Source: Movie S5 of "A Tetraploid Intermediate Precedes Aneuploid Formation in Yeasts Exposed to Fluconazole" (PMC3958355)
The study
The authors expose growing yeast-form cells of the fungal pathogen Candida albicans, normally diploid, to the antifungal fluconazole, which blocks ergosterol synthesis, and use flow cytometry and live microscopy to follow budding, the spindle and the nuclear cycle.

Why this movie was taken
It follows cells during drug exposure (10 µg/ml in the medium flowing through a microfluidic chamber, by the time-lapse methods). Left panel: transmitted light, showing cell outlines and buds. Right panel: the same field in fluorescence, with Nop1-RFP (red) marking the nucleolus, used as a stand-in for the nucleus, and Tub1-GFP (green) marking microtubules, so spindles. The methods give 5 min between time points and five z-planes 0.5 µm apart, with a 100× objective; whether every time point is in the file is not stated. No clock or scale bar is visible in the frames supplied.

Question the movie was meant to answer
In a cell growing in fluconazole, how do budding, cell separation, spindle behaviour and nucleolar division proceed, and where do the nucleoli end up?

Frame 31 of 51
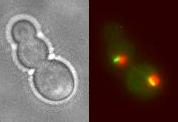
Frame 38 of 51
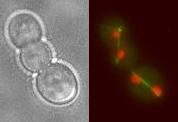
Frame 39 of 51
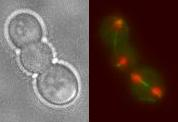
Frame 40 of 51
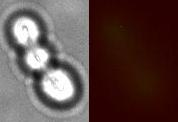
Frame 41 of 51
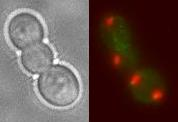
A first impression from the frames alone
The budless mother aligns anaphase on the old neck, with one pole docked there, but the nucleus stays inside. Seen: the short spindle pivots freely up to 32. By 35 the elongated spindle runs along the mother's axis with one pole beside the old neck, and both Nop1 products remain in the mother through 51. No bud is outlined. Inference: the mother may treat the still-attached daughter as her bud, with neck-associated microtubule capture at the old site orienting the spindle. The nucleus then halts there because the neck is partly closed, the pulling machinery lies in the new bud, or the spindle simply fits the cell's long axis. This is the event that leaves two nucleoli in one cell and could raise ploidy in a later cycle.

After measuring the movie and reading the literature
Budless mother's spindle tilts toward old neck
In one drug-treated yeast whose daughter never split off, the mother's spindle stretches inside the mother at a slant and swings part-way toward the old neck, but both halves of the nucleolus stay in the mother, as the authors already show and draw; no sign of a pull through the neck could be proved.

Neither test that would prove old-neck targeting can be run here: spindle angles in many budless mothers whose long axis differs from the neck axis, and a neck or motor marker. The one test that could be run, an automatic search for a microtubule through the old neck, was inconclusive in this cell and negative in the other trimera.

In fluconazole, this mother and daughter fail to separate and make one new bud, on the daughter. Both nuclei still divide. The question was whether the budless mother aims her spindle at the old neck, as if the attached daughter were her bud.

The core event is real in this one cell. By frame 34 (455 min, matched to Fig 5A) the spindle has elongated; both nucleolar halves stay in the mother to the end and no bud is visible on her.

'Aligned and docked' is too strong. At onset the spindle is 35 degrees off the neck axis, with its near pole 9.6 px inside the neck plane and to one side. Over five frames it turns from 18 to 38 degrees against a neck axis of 53, and the pole comes within 3.2 px without entering. The mother's long axis is only 5-12 degrees from the neck axis, so the turn cannot tell neck attraction from settling into the long axis. Before elongation, frames 29-32 had lain closer to the neck axis than the onset did.

A thin green track from the near pole through the old neck at frame 35 looked promising. In the automatic search, frames 35 and 36 rank second and third of 39, but frame 51, after the spindle has gone, ranks first; the sister spindle in the new neck scores about three times higher. It is a lead only.

Movie S6, the only other two-colour trimera opened, also divides inside a budless mother, 15-35 degrees off her long axis, then collapses near the neck.

Both spindles are visible to frames 38-39 and gone by 41. In binucleate S. cerevisiae, one spindle entering the bud is followed by breakdown of both, so the sister's success may end the mother's mitosis early. That is inference. A closed neck is less favoured, since nuclei and spindles occupy or stretch into necks in Figs S2 and S4, but those are other cells.

The paper already holds the event: Fig 5A prints it, the text counts 5/19 trimeras with two separate nucleoli in one compartment, Fig 10 draws the slanted spindle, and the Discussion proposes failed alignment with the neck. What is added is angles and distances in one cell.

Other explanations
(1) Long-axis fit. Mother axis ratio 1.15-1.21, long axis 42-48 degrees, only 5-12 degrees from the neck axis; the spindle's last angle (38) is nearer the long axis than the neck axis (53). About 50% as main cause of the rotation, not exclusive of pulling. Against: S6 spindle stays 15-35 degrees off its long axis. (2) Random oblique elongation: fits the 35-degree offset; the steady rotation is weakly against. About 25%. (3) A partly closed neck blocks the nucleus: Fig S2 and Fig S4 show nucleoli, spindles or nuclei in or stretching into trimera necks, but those are other cells, and the frame-35 track is not secure. About 20%. (4) Hidden bud above or below the mother: no outline or displaced nucleolus; five planes over 2 micrometres would not exclude it. About 5%. (5) The frame-35 track is a daughter microtubule or background: about 50%, raised because frame 51 scores higher.

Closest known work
Nearest: PMC3958355 (opened), the same cell and outcome, drawn in Fig 10; left as new are only the angle and pole-distance numbers. PMC4887205 (opened, S. cerevisiae): long cytoplasmic microtubules through the bud neck are a hallmark of mispositioned spindles, and in binucleate cells both spindles break down soon after one enters the bud. Same: a mispositioned spindle beside a correctly placed one. Differs: species, genetic cause, an active bud neck rather than an old one. PMC5797091 (opened, C. albicans int1 sep7): trimeras like those in fluconazole and mitotic exit before spindle alignment, giving multinucleate cells; genetic cause, no old-neck tracking that I saw. PMC3983083 (abstract only): Kar9 and dynein guidance of astral microtubules. PMC4767323 (abstract only): C. albicans filament nuclear division.

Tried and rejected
Ellipse fits to the bright halo flipped by about 90 degrees because the ring has two edges; replaced by a RANSAC fit to the dark wall, 55-63 of 65 points inliers at frames 10-41 (frame 5: 42/65). Axes from the green cytoplasm were unstable because the spindle contaminates them. A fixed neck-profile scan did not isolate the frame-35 track; the hand-drawn path gave it the highest contrast, but an automatic search with a positive control ranked a late frame, 51, above it, so the track was downgraded. S6 spindle poles were too faint, so the nucleolar axis was used. Seven literature searches returned no title or abstract reporting old-neck capture in trimeras.

